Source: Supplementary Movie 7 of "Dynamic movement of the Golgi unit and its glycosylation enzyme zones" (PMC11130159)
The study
The authors use CRISPR/Cas9 to knock tags into the genes of Golgi proteins in cultured human cells, and use several kinds of super-resolution microscopy to examine how the Golgi is built and where its glycosylation enzymes lie.

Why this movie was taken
Other live movies in the paper used cells transfected with fluorescent giantin or golgin-84, so overexpression could have affected what was seen. Here a living Caco2 cell carries a Halo tag knocked into the golgin-84 gene, so the Golgi protein is made at its endogenous level. No drug treatment is mentioned. Single panel, greyscale: white is golgin-84-Halo. 2D time-lapse by Airyscan confocal microscopy. The movie opens with a yellow title; a clock in minutes is printed at upper left, reaching 25.0 min in the last frame. Playback is 150x real time; the frame interval is not stated for this movie (probably about 0.5 min). Scale bar 5 µm. Coloured arrows and arrowheads are added by the authors.

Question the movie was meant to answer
How do the shape, position and arrangement of golgin-84-labelled Golgi structures compare over time when the marker is not overexpressed?

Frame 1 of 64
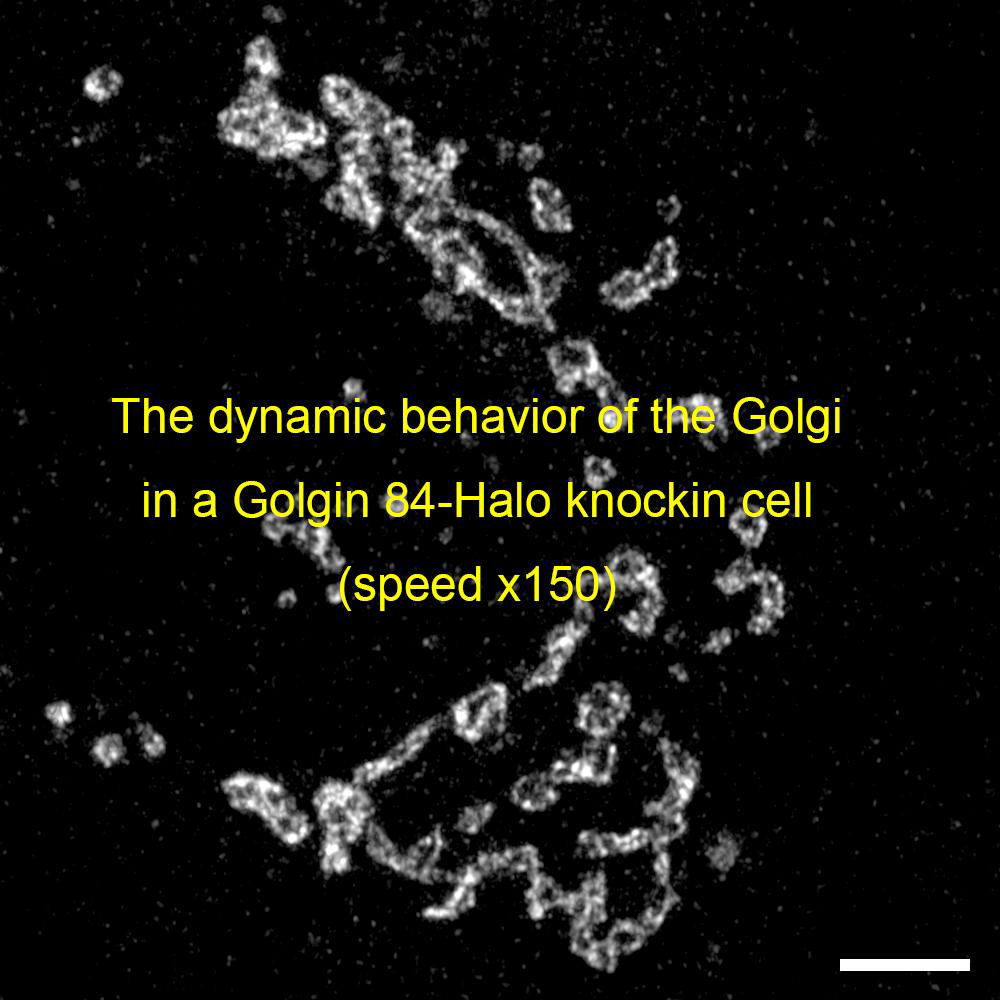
The Golgi in this Caco2 cell, from an intestinal epithelial cancer line, is a set of flattened membrane cisternae that receive cargo from the ER, modify its sugars and sort it onward. In mammalian cells, stacks are usually held near the nucleus by microtubules and dynein and joined laterally into a ribbon. Golgin-84 is a membrane-anchored coiled-coil protein, known from other work to sit mainly at cisternal rims, where it helps tether COPI vesicles and maintain the ribbon. With Halo knocked into its own gene, the signal reports endogenous golgin-84, so the movie can test whether Golgi units move, join or separate without overexpression.

At the start, the Golgi is an extended, incomplete network rather than one compact ribbon. Golgin-84 outlines many rings roughly 1–2 µm across with dim centres, as expected if it lines the rims of cisternae seen face-on; narrow paired lines are probably similar units seen more edge-on. Many units are packed into clusters or strung into chains, and some chains curve around openings several micrometres wide. Others stand alone, well away from the main network. Because this is a single optical plane, some apparent gaps may be bridged above or below, and one frame cannot show whether the isolated units are fixed or mobile.

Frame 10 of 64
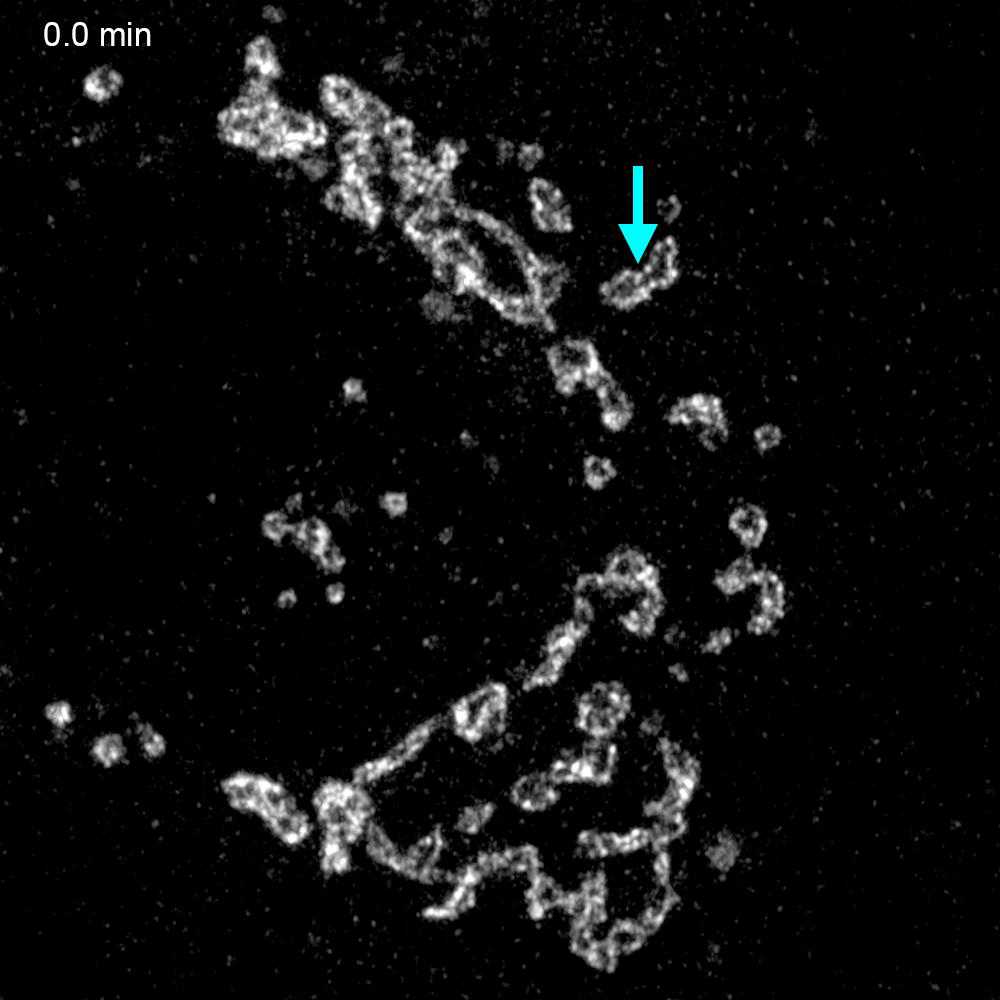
The Golgi has not yet had time to change: the clock still reads 0.0 min and every unit is where it was, so this is the same moment with the title removed. What is newly visible is the region between the two large networks, where golgin-84 marks a loose scatter of small units. Some are single rings about 1 µm across, and others are joined in short chains of two or three. Endogenous golgin-84 therefore labels a range of Golgi assemblies, from lone units to long chains, so scattered units cannot simply be blamed on overexpressing the marker.

The authors' arrow picks out a two-lobed element in which two ring-like units meet at a narrow junction. It could be two stacks joined by continuous membrane, as in a ribbon, or two separate units touching or tethered. Golgin-84 at the rims cannot distinguish these; whether the lobes later move together or part will be more informative.

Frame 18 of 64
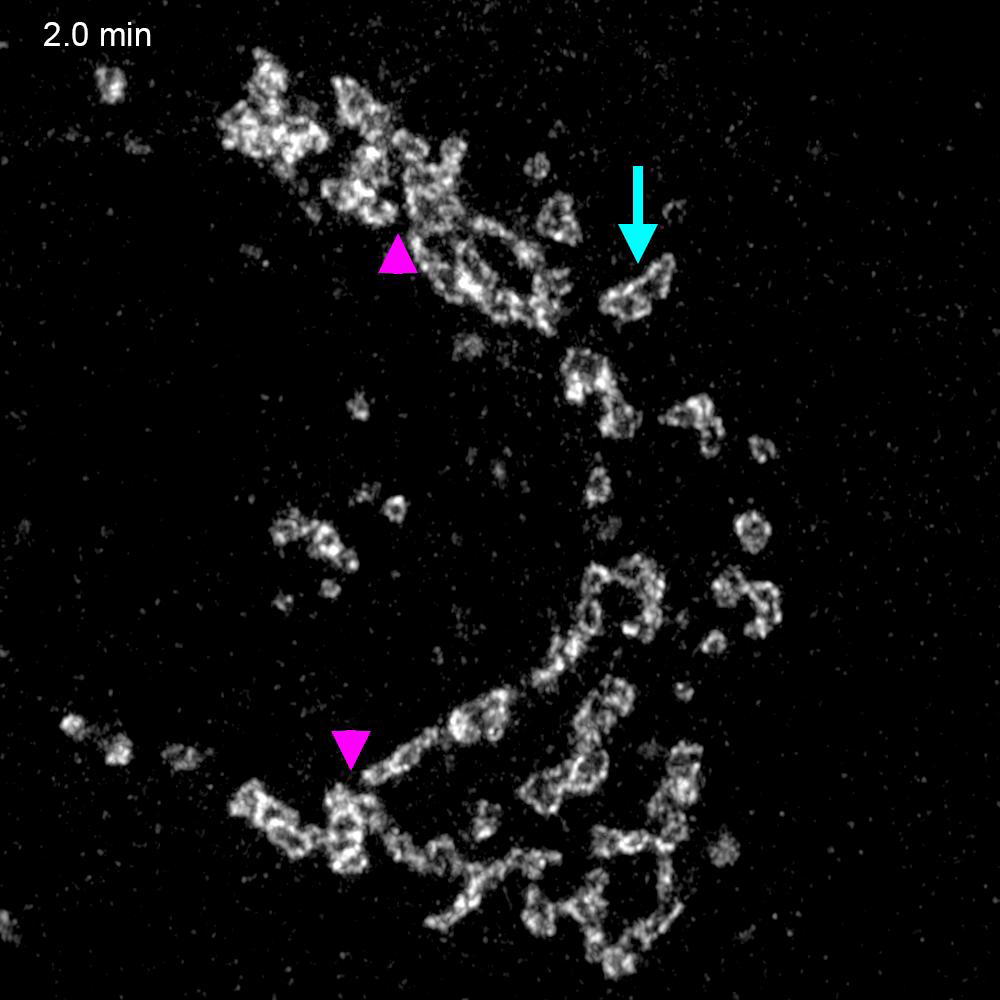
The Golgi is rearranging its connections within two minutes while most units keep their neighbourhoods. In the lower network, the slender strand that met a compact cluster at 0.0 min has parted from it by 0.5 min, and a narrow gap remains at 2.0 min. In the upper network the authors also mark a gap, at the edge of its middle group of packed units where the elongated loop begins. That gap was already there at 0.0 min, so it is not a new break.

Contacts also form: the compact cluster comes to touch the elongated unit on its other side. A lone round unit inside the lower network lengthens toward the chain below it, but is not clearly joined. The two-lobed element narrows at its waist at 1.5 min and is broad there again at 2.0 min. Its lobes stay together, which favours linked lobes over a chance contact, though rotation could look similar.

Endogenous golgin-84 thus reports a network whose links are probably labile. Motor pulling on weak tethers or thin membrane bridges could open such gaps, but an unlabelled or out-of-plane bridge may persist, so membrane fission or fusion is not shown.

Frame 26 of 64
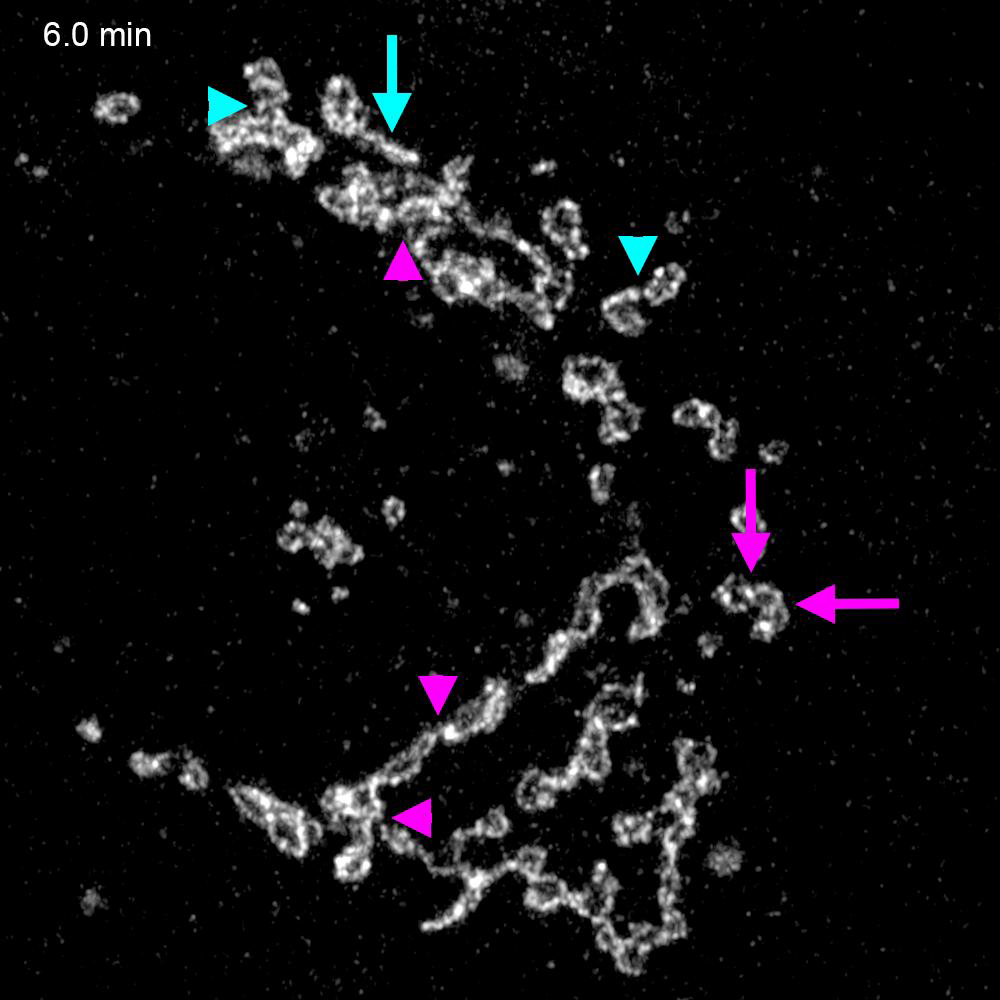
The Golgi is trading neighbours: units separate and rejoin within minutes, while the network keeps its layout. The gap between the slender strand and the compact cluster closes by about 4 min, so that break was reversible. The strand's other end, clearly separate from the oval unit at 2.5 min, nearly touches it by 6.0 min. The cluster parts from the chain below it at about 3.5 min, while the lone round unit gains a thin link to that chain by 6.0 min.

The two-lobed element now shows two distinct rings, with golgin-84 across the waist from about 2.5–3.0 min and only a thin neck by 6.0 min. A single unit may be partitioning in two, as the authors' separation mark implies.

In the upper network, units at the near edge of the end cluster stretch into a thin bridge to the middle group at 4.0 min. By 4.5 min its far end has let go, leaving a straight extension on one ring. The extension therefore probably began as a pulled-out link, although a cisterna turned edge-on could look similar.

Such exchange fits stacks joined by weak tethers or thin, remodelling membrane bridges. Golgin-84 shows when rims approach or part, but not whether their lumens connect.

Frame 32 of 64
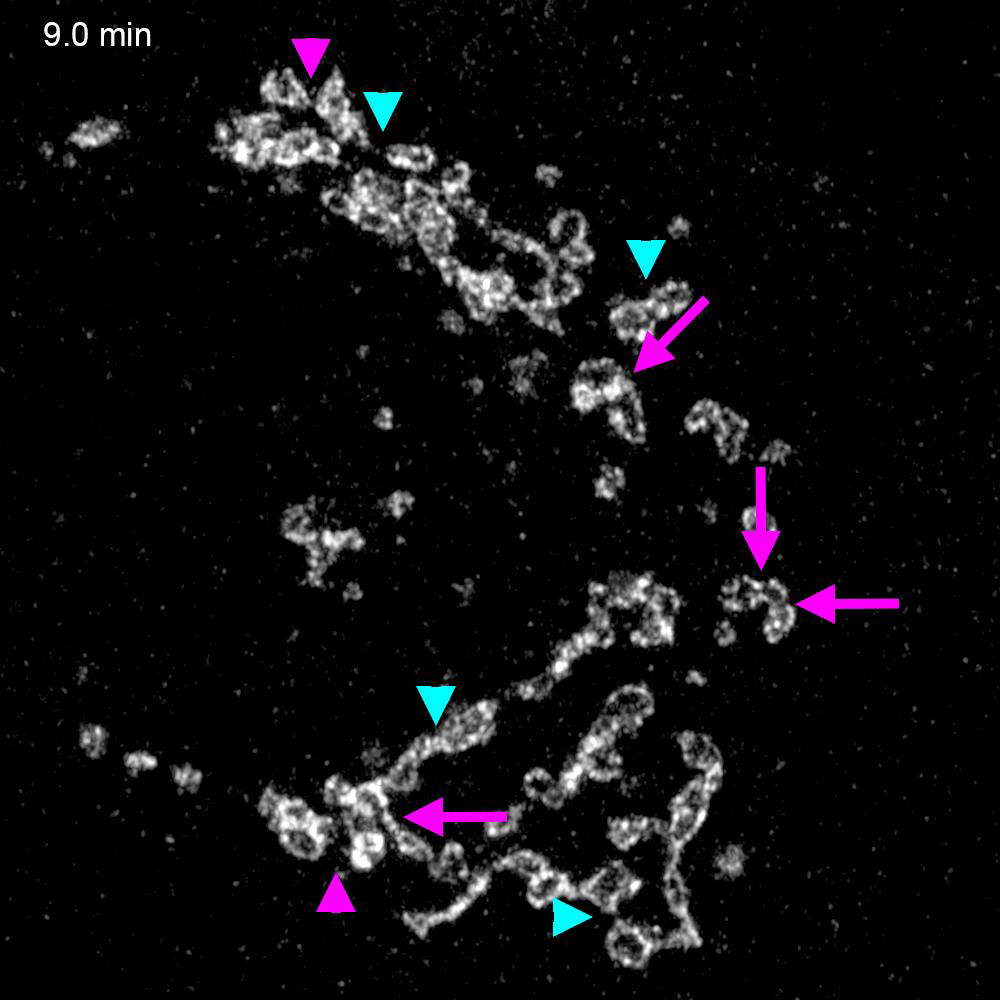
The Golgi is remodelling as well as trading neighbours: a projection from one unit has become a separate unit. In the upper network, the thin extension breaks from its ring at 7.5 min, touches it again at 8.0 min and is clear of it from 8.5 min. By 9.0 min golgin-84 outlines a small oval with a dim centre. This fits a tubule cut by fission that relaxes into a small cisterna, but a separate edge-on cisterna that turned remains possible, since golgin-84 does not show lumens.

Two other changes occur beside it. The ring standing on the end cluster is drawn out on a neck and detaches at 8.0 min, then lies close to its other neighbour by 9.0 min. The elongated loop gains a bridge to the middle group at 8.0 min and is still joined to it at 9.0 min.

In the lower network, the compact cluster regains a thin connection to the chain below it by 8.5–9.0 min and closes on the broad unit at its other side. From 6.5 min, by contrast, a ring at the far end separates from its neighbour yet stays attached to the next chain. The overall layout hardly changes, so gains and losses of contact are local, perhaps with microtubules holding the larger arrangement.

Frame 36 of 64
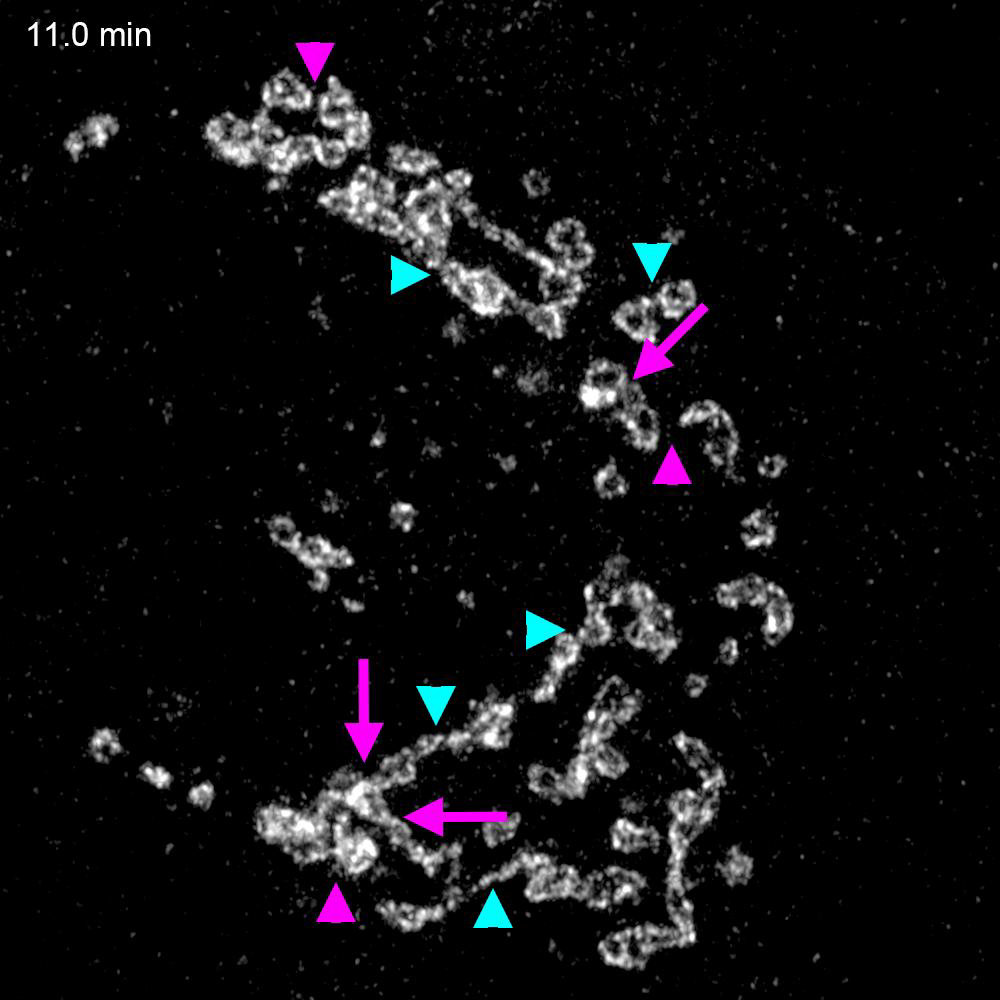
The Golgi keeps rewiring locally, and some links now thin before they part, which suggests they are being stretched. In the lower network, the short strand leading away from the compact cluster to the ring group at the network's opposite end narrows at its junction. It shows a clear gap by 10.5 min and nearly touches again by 11.0 min. The long lower strand draws out into a fine, beaded thread over the same period. In the upper network, one side of the loop becomes straighter, as if under tension. Motor pulling on membrane bridges could explain these changes, but tilting out of the plane could also thin them.

Elsewhere units come together. In the end cluster of the upper network, the ring that had detached at 8.0 min meets its other neighbour at about 10.0–10.5 min, so it has changed partners, although a small gap shows again at 11.0 min. Its cluster now surrounds an opening. The compact cluster closes against the broad unit beside it by 10.0 min and stays joined, while two adjoining pieces of an isolated Golgi element become one smooth arc. Golgin-84 thus reports lasting association here, though whether the cisternae fused remains unknown.

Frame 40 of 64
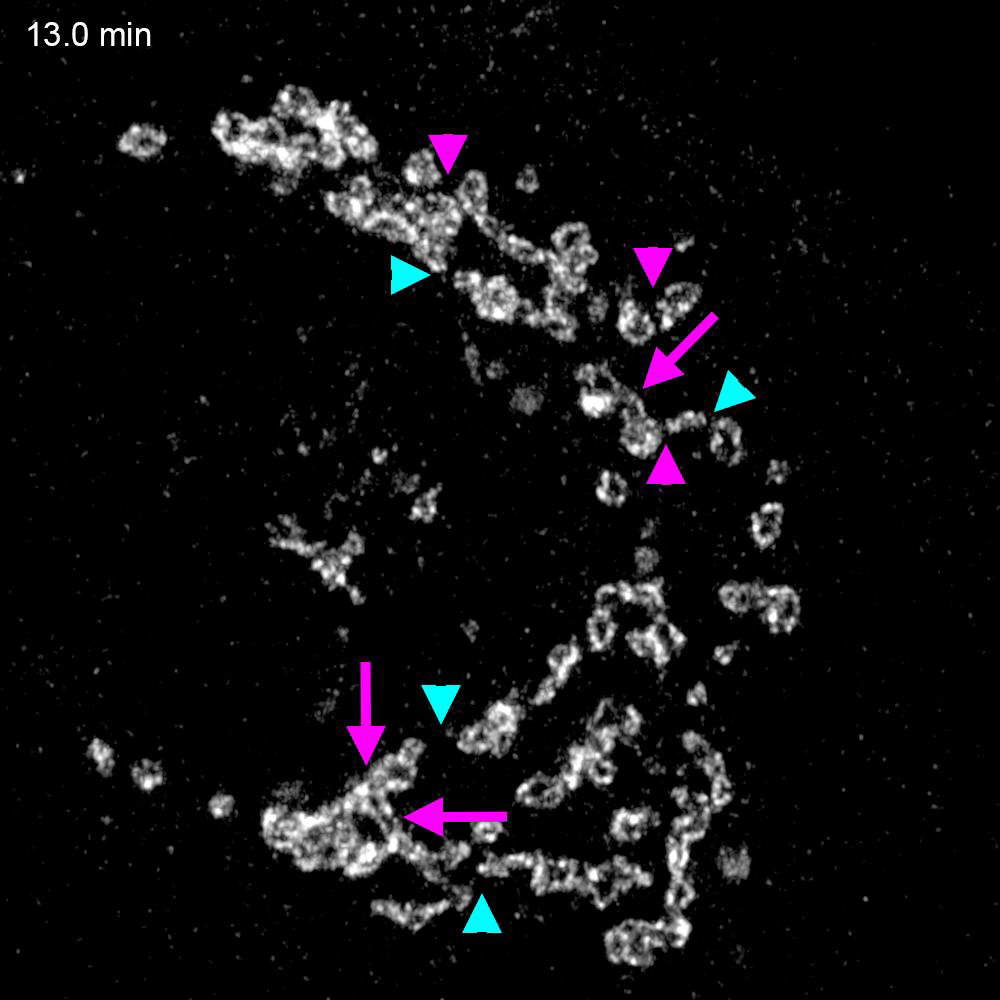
The Golgi parts one long-held pair while membrane from another unit changes hands. The two-lobed element, linked through a narrowing waist since the start, comes apart at 11.5 min, and its two rings are still separate at 13.0 min. A unit that began as one outline has thus become two, the clearest separation so far.

Nearby, a curved unit extends a slender arm toward a neighbouring element made of two joined rings. By 12.0 min the arm almost spans the distance while still joined to its own ring. By 12.5 min it has parted from that ring, and at 13.0 min it lies close against the new neighbour. This would fit a tubule that tethers at its tip and is cut at its base, a possible route for sharing enzymes and cargo. Golgin-84 cannot show whether lumens joined, and a separate edge-on cisterna remains possible.

Other links break too. In the lower network, the slender strand from the compact cluster is drawn thin, then breaks by 12.5 min, and by 13.0 min its ends are blunt and farther apart, as if tension were released. The beaded thread opens by 13.0 min. In the upper network, the loop's bridge to the middle group is lost by 13.0 min. The compact cluster and the paired rings hold together, so links differ in how long they last.

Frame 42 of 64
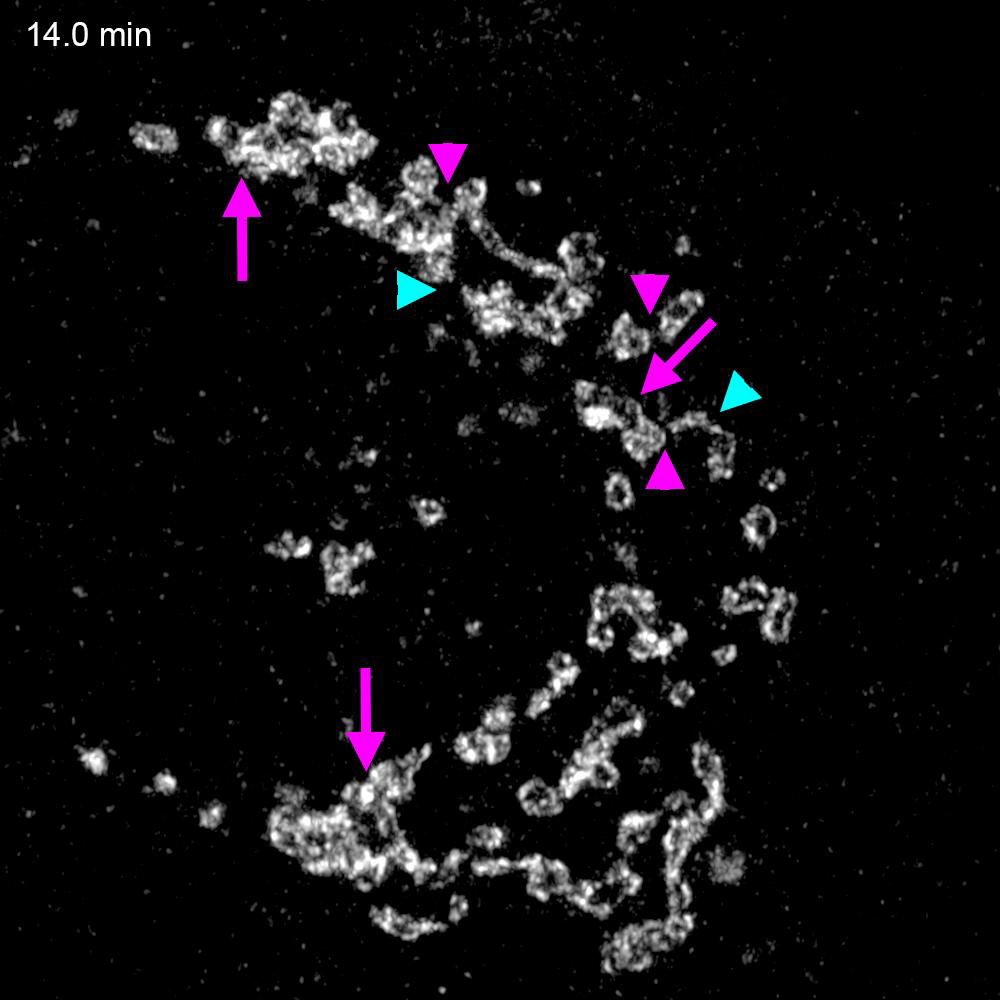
The Golgi keeps reversing its links, and the arm that had changed partners shows it best. It remains against the paired rings at 13.5 min, but by 14.0 min it arches back to the ring it had left, nearly bridging the two. It may have stayed tethered to its ring by a bridge too thin, too poorly labelled or too far out of plane to see, or it may have been captured again.

In the upper network, a slender process from the loop reaches the middle group at 13.5 min, then withdraws by 14.0 min, leaving a wider gap. The small oval that had separated earlier now touches the middle group, so a released piece seems to have been taken up by a new neighbour. Close by, a broken, beaded strand becomes a smooth, thin thread between a ring and its neighbours, as if membrane were drawn out between them. The broken lower chain nearly reconnects, while an isolated branched element separates into two pieces. The two rings of the former two-lobed element remain apart.

Opposite changes within a minute suggest local pulling and capture of membrane, though golgin-84 cannot show fusion.

